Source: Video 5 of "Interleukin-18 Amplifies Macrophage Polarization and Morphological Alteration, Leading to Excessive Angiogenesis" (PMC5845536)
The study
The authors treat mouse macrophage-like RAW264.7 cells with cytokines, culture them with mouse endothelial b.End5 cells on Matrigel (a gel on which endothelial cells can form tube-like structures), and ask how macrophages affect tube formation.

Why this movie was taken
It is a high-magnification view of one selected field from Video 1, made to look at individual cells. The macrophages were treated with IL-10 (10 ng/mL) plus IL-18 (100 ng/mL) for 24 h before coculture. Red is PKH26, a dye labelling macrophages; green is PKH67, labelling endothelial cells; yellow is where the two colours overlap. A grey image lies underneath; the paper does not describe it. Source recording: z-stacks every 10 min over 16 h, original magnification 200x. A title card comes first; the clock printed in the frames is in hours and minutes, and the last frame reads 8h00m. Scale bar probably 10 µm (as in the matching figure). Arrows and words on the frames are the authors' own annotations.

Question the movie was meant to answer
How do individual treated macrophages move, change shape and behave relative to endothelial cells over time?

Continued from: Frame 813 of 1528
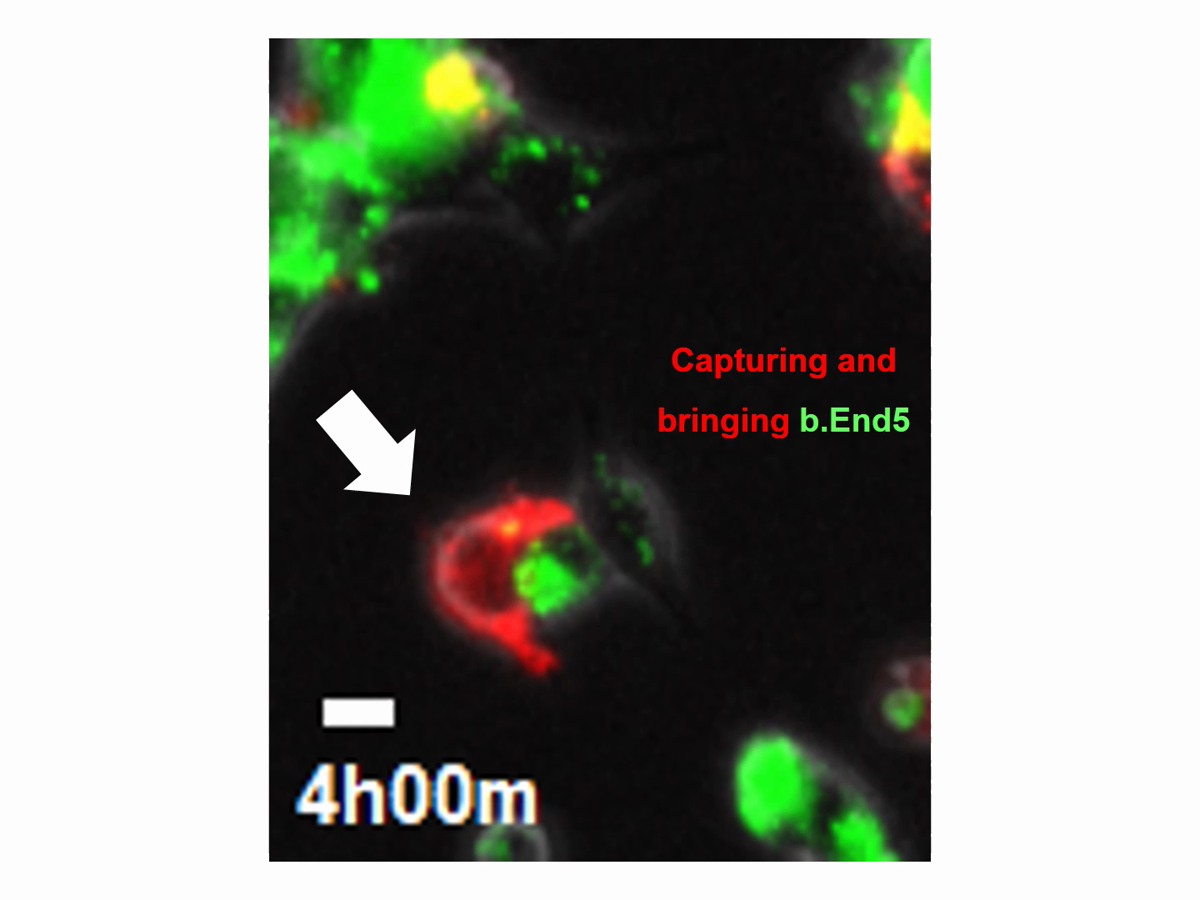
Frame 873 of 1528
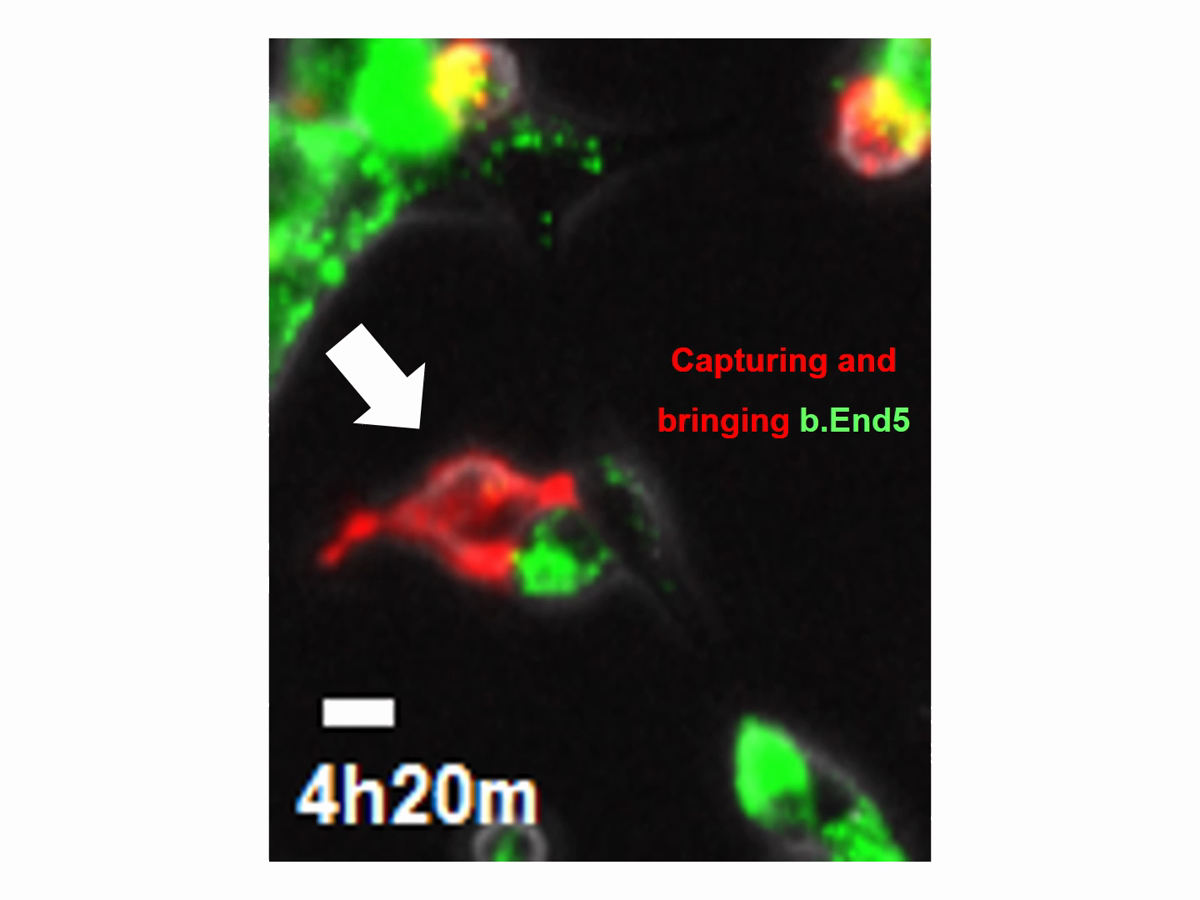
The macrophage opens its third embrace without engulfing the b.End5 cell and becomes stretched between that contact and the open gel. At 4h10 a knob-tipped process emerges opposite the partner while both arms remain. By 4h20 it has lengthened, the long arm has shortened to a blunt lobe against the partner, and the other lobe is wedged toward the dim cell. Actin-driven extension at one end, with adhesion at the other, probably puts the cell under tension. The partner hardly moves, so its anchorage seems to resist any pull and "bringing" remains unshown. Its PKH67-rich patch shifts around the cell, perhaps through rotation or vesicle movement.

The macrophage's overlap becomes diffuse, then a faint spot away from the partner; internal cargo may have dispersed or left focus.

The dim cell's tail lengthens. The spread endothelial cell sharpens a corner between concave edges, with puncta entering its tip, consistent with tension between adhesions. Beside it, overlap granules now extend into the round outline, making it more likely that the outline belongs to the second macrophage.

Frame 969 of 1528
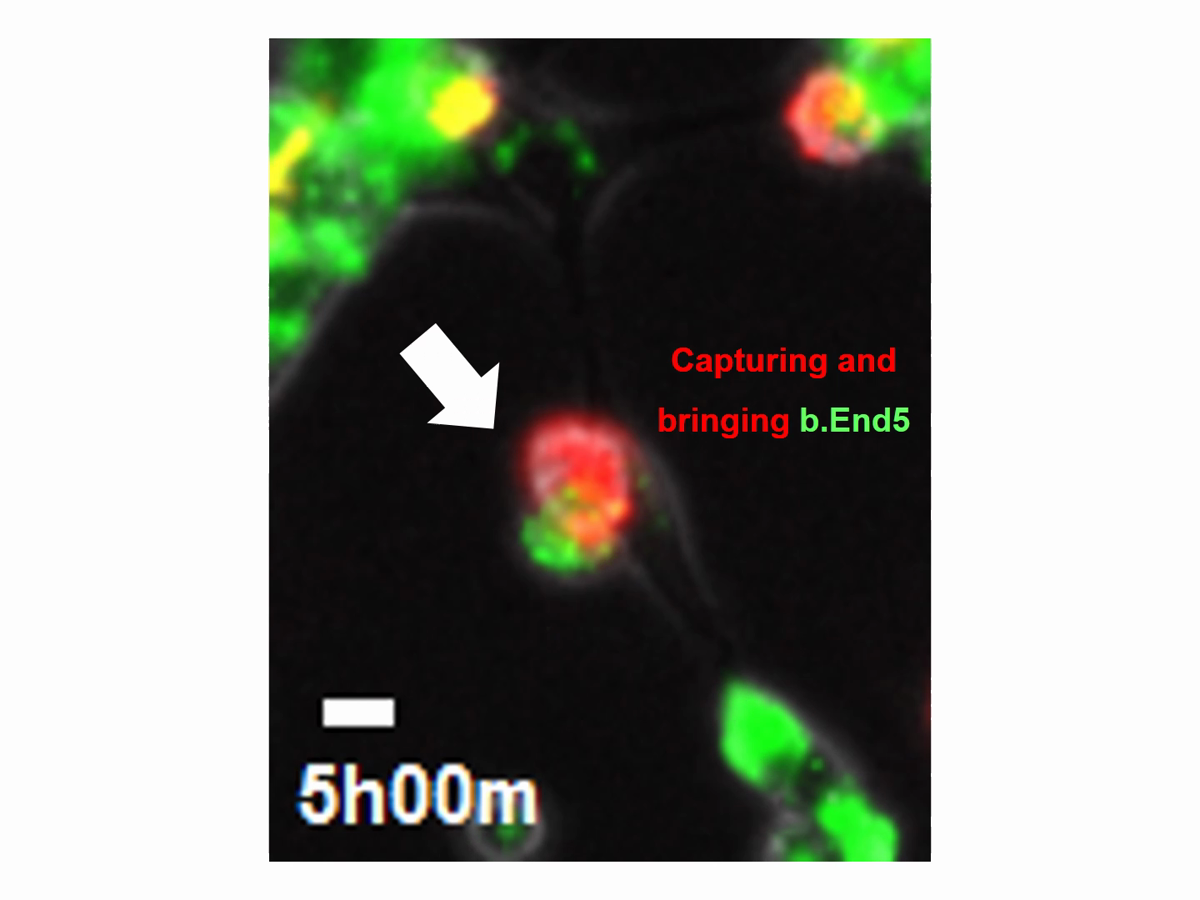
The endothelial cells begin to link into a network while the macrophage abandons its stretched posture and climbs onto its partner. The dim cell lengthens at both ends: its tail meets the bright endothelial pair, whose near cell points toward it by 4h40, and by 4h50 its other end appears joined to the drawn-out corner of the spread cell. The thin strand with concave edges suggests cells pulling against anchored neighbours, an early cord. It forms while the macrophage is still stretched toward the open gel.

The macrophage extends and withdraws side processes, stretching farthest from the contact at 4h50 while its arms still hold the partner. Within the next ten minutes it rounds up beside the new strand, probably because its far adhesion fails and actomyosin recoils toward the stronger contact. Broad overlap now fits stacking as well as uptake.

The partner is no longer stationary: it shifts about 5 µm in these 40 minutes, toward the strand and the spread cell rather than toward the macrophage's free end. "Bringing" now has movement behind it, but cord tension or the partner's own crawling could drive it.

The macrophage at the separate endothelial cell partly detaches at 4h40–4h50, with its overlap shrinking, then overlaps again, favouring stacking for much of that signal.

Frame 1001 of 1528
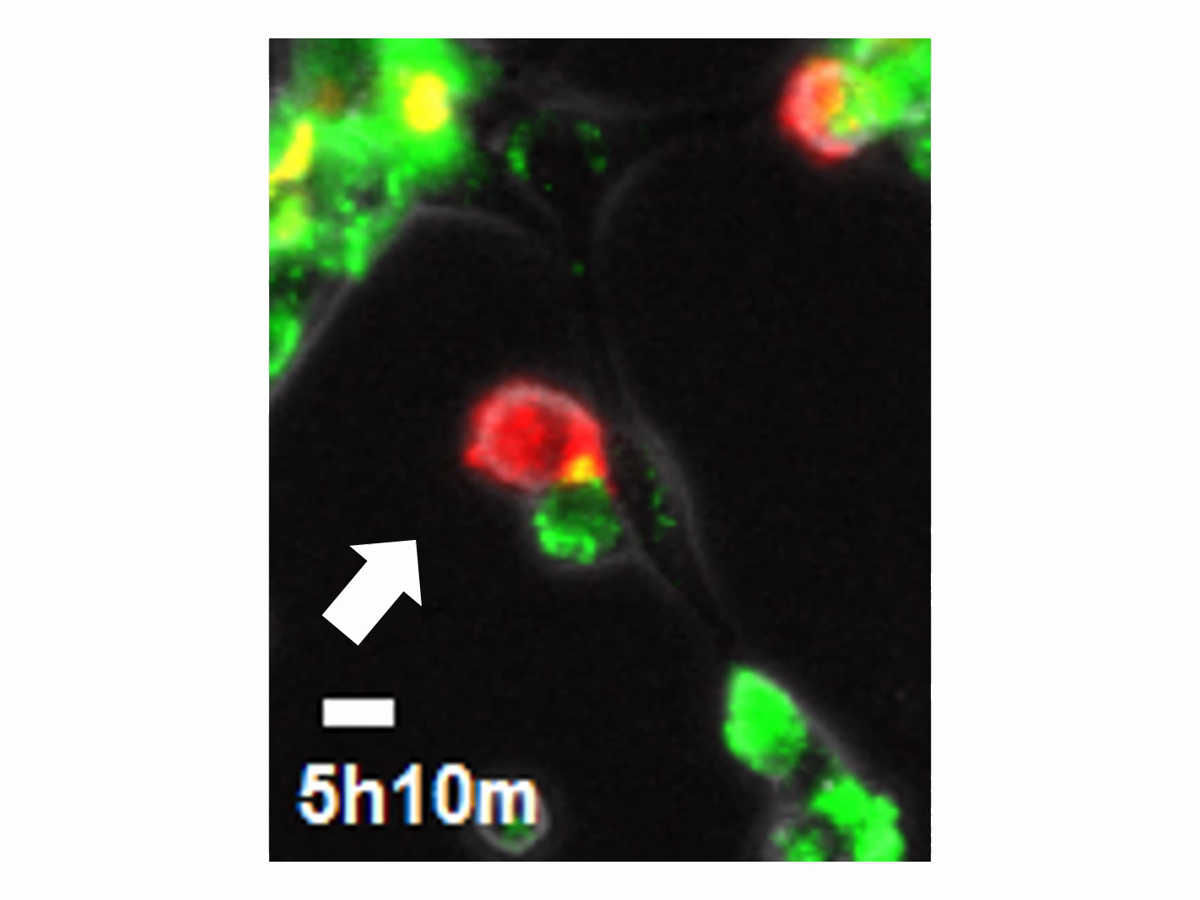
The macrophage climbs down from its b.End5 partner and moves to its side, keeping only a narrow contact next to the strand. The broad overlap collapses within ten minutes to one compact spot at the junction, so most of it was stacking rather than uptake. The remaining spot could be transferred membrane or a small overlap at the contact. The macrophage rounds up, with a blunt nub facing the gel and a thin tapered edge wedged between partner and strand, as if contraction has drawn in its body while adhesion holds there.

The uncovered partner is whole, so engulfment has failed again. It has shifted about 3 µm farther along the strand, roughly 10 µm since 4h00, so it is being displaced into the cord; whether the macrophage, cord tension or its own crawling does this cannot be separated. Its PKH67 lies mostly away from the macrophage, and a thin edge at its base now seems to join the dim cell's tail, perhaps the start of its recruitment into the cord.

The strand persists, with a punctum in its narrow stretch, consistent with a membrane-bounded endothelial process. The second macrophage's overlap shifts deeper into the bright cluster.

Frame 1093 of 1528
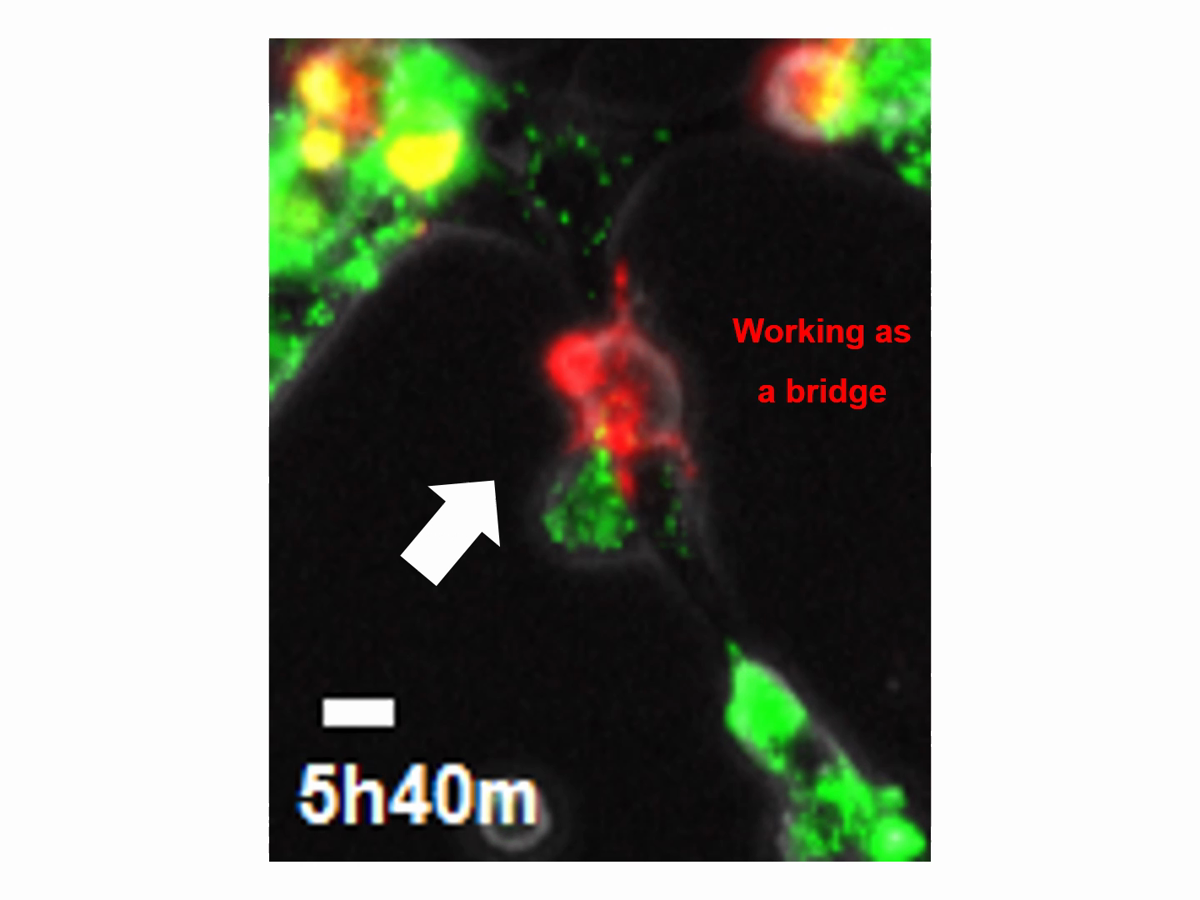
The macrophage stops circling its partner and anchors itself along the endothelial strand, touching several cells at once. At 5h20 it probes the open gel with a thin process. By 5h30 its body has moved up beside the strand, with one thick process toward the large cluster, a finer one at the strand and a foot still at the partner. The thick process draws back into a lobe by 5h40, while thin processes reach along the strand toward the spread cell and down both sides of the dim cell. Probably, adhesions on endothelium hold while the gel-facing one fails.

The authors' "bridge" fits this geometry, but the endothelial strand came first, so the macrophage joins it rather than founding it; load-bearing is untested.

The partner changes from round to peaked toward the macrophage, consistent with adhesive pull or its own spreading. The overlap spot shrinks almost away by 5h30, so it was probably mostly contact overlap.

The bright pair's near cell sharpens a PKH67-rich tip into the strand, suggesting tension along the cord.

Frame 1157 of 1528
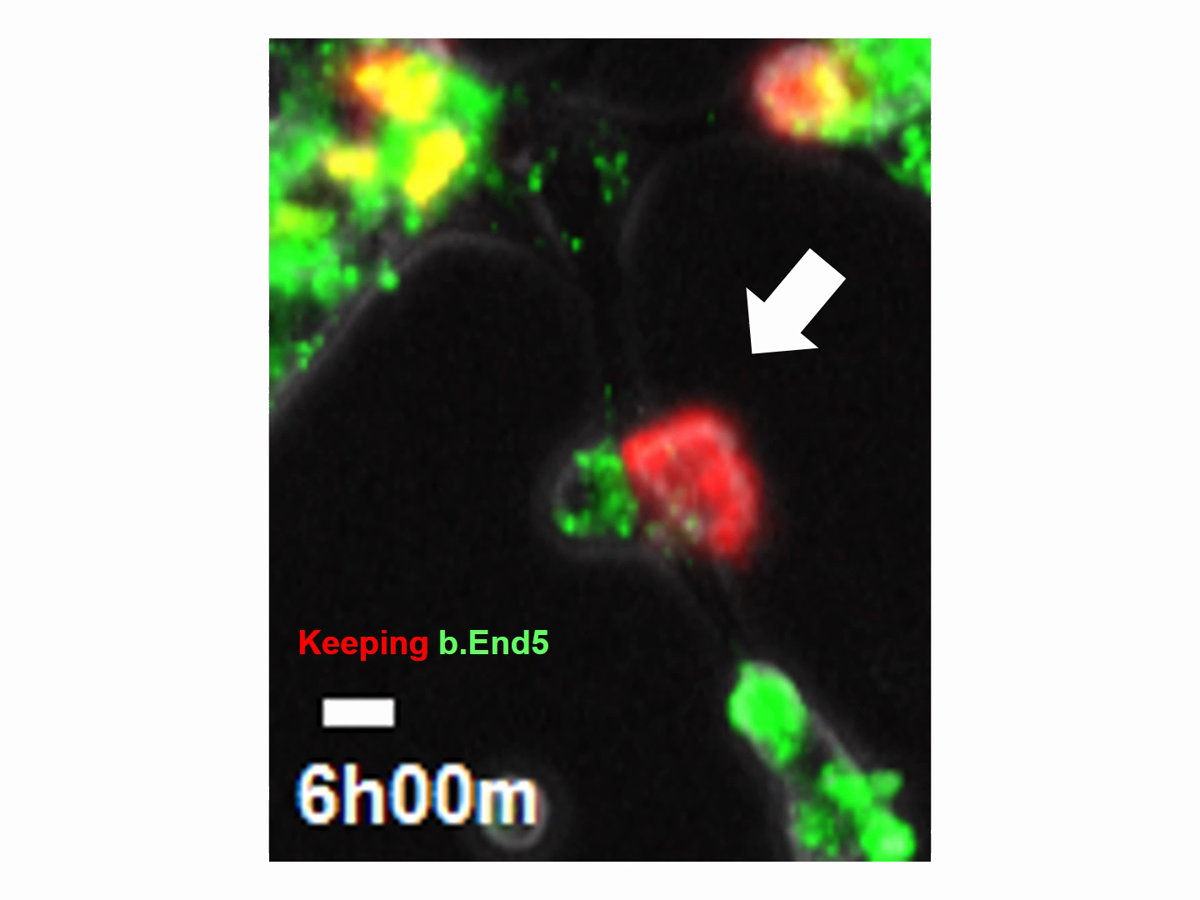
The macrophage gives up its stretched posture and gathers itself against its b.End5 partner and the dim cell. By 5h50 its processes along the strand have withdrawn and it forms a dome over part of the dim cell. By 6h00 it has slid to the partner's side with a straight contact face, probably through actomyosin contraction while its endothelial adhesions hold. The authors' "keeping" fits the lasting contact, but the partner stays whole and nearly in place, so active retention is not shown.

The strand toward the spread cell remains outlined after the macrophage withdraws, so it does not need that bridge to persist, at least over 20 minutes. The partner's peak relaxes as the macrophage shifts, favouring adhesive pull over its own spreading. Its PKH67 again gathers on the contact side, while overlap there nearly disappears; faint overlap remains over the dim cell, where stacking is likely.

The bright pair's near cell loses its PKH67-rich tip by 6h00, perhaps through reduced tension or vesicle movement, though the cord's outline continues.

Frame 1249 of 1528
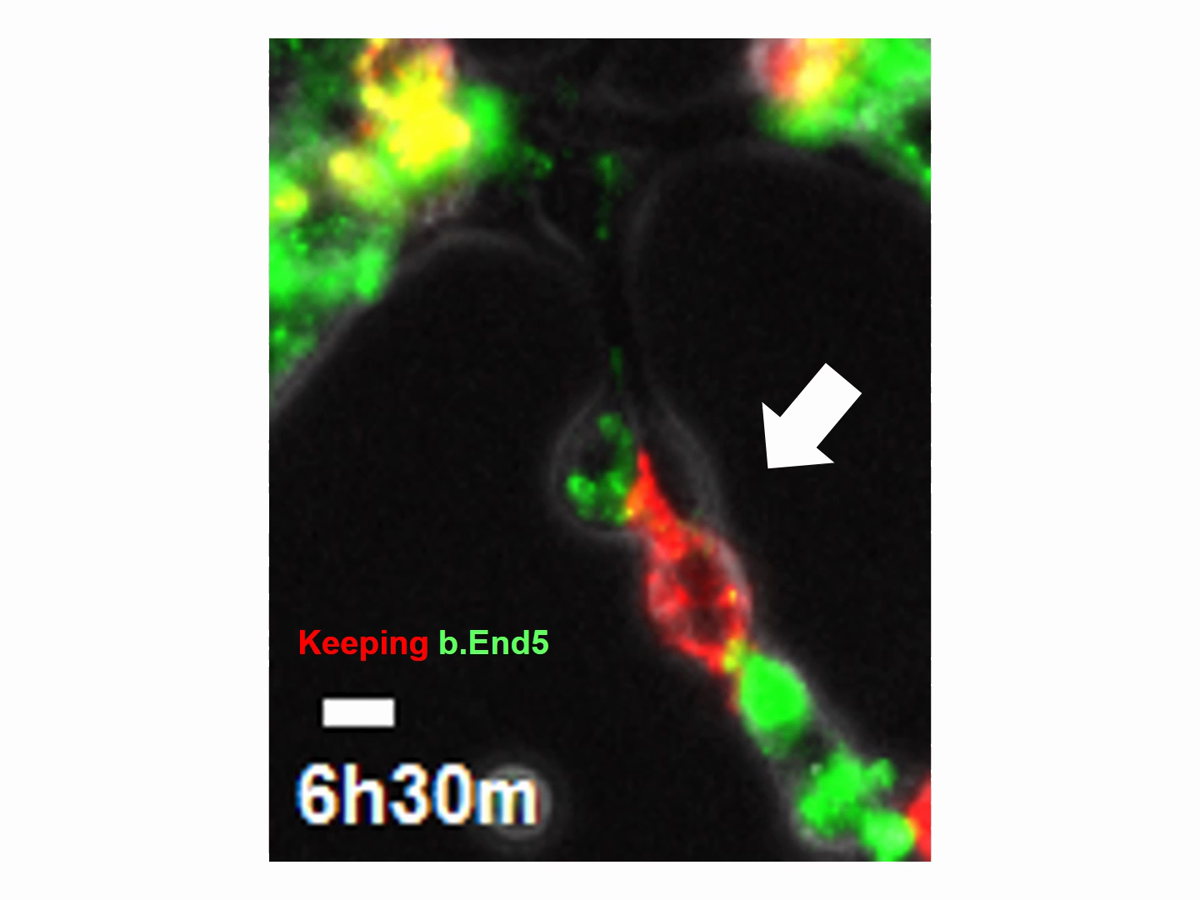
The macrophage shifts from hugging its b.End5 partner to stretching along the cord, linking the partner to the bright endothelial pair. It slides partly over the partner by 6h10, moves past it by 6h20 while a tapered arm holds on, and by 6h30 is spindle-shaped with its other end on the pair's near cell. Probably its new front follows the dim cell's tail while the rear adhesion resists release. This is a clearer "bridge" than before, but again along an endothelial path laid down earlier.

The partner stays whole and becomes teardrop-shaped, its outline tapering into the strand, which supports recruitment into the cord. Macrophage pull is unlikely to be the sole cause, since the taper points away from the macrophage.

Broad overlap at 6h10 shrinks as the macrophage moves off, so most was stacking. A spot at its far side at 6h20 may be carried material or dim-cell membrane. Another macrophage appears beside the bright pair.

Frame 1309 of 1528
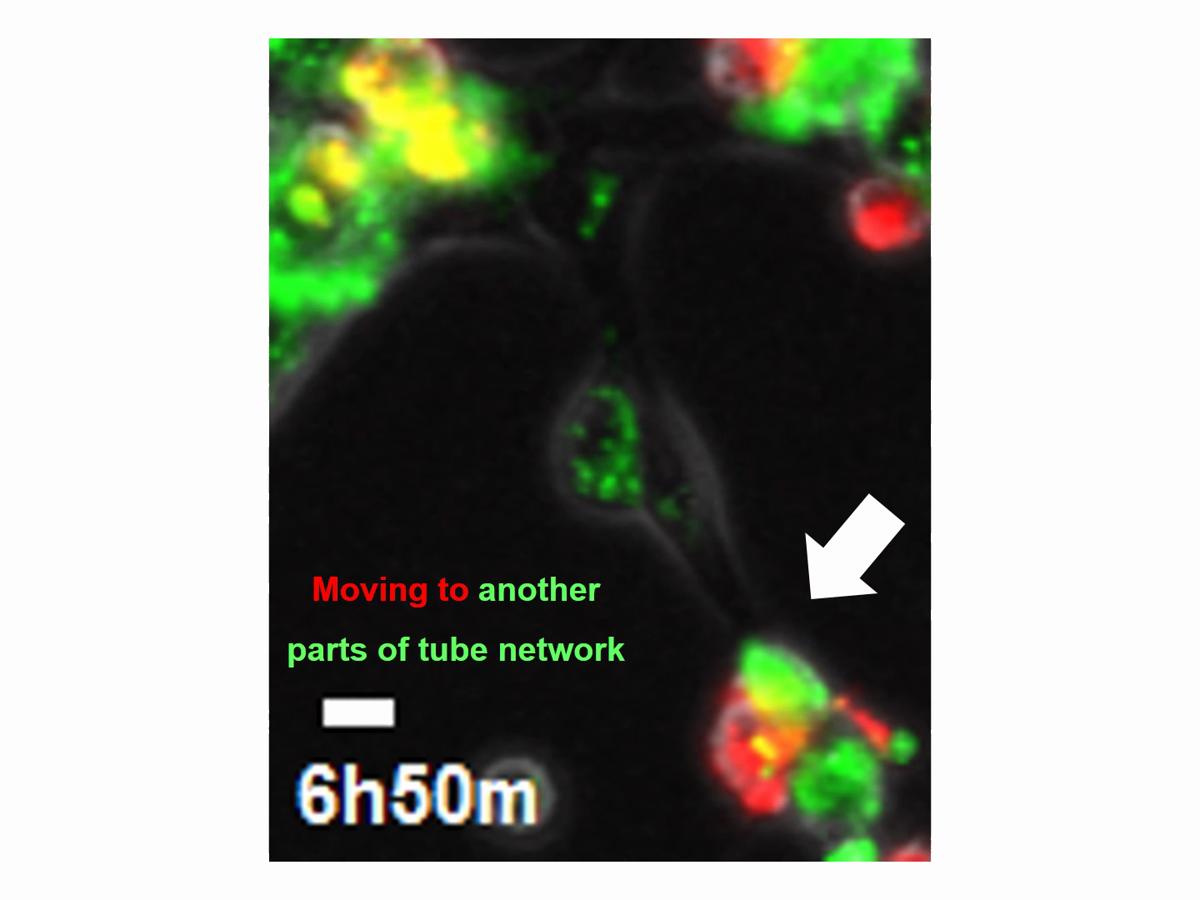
The macrophage lets go of its long-time b.End5 partner and travels along the cord to the bright endothelial pair. By 6h40 its rear arm has shortened into a blunt lobe, and processes flank the pair's near cell. By 6h50 the body has passed that cell and lies against both members of the pair. New adhesions ahead, with actomyosin hauling in a rear that finally detached, would explain this. The authors' "moving to another part" fits.

The partner is left whole and in place, and thin outlines still join it and the dim cell to the pair. The cord therefore survives without macrophage contact for at least ten minutes, so "keeping" looks unnecessary over that time. The partner's PKH67 still lines its dim-cell side at 6h40 and spreads out by 6h50, so macrophage pull alone cannot explain its lopsidedness.

The near cell keeps its outline while shifting from encircled to capping the macrophage, so engulfment again fails. Broad overlap there is probably stacking; a compact spot within the macrophage could be cargo. A separate rounded macrophage appears near another cluster.

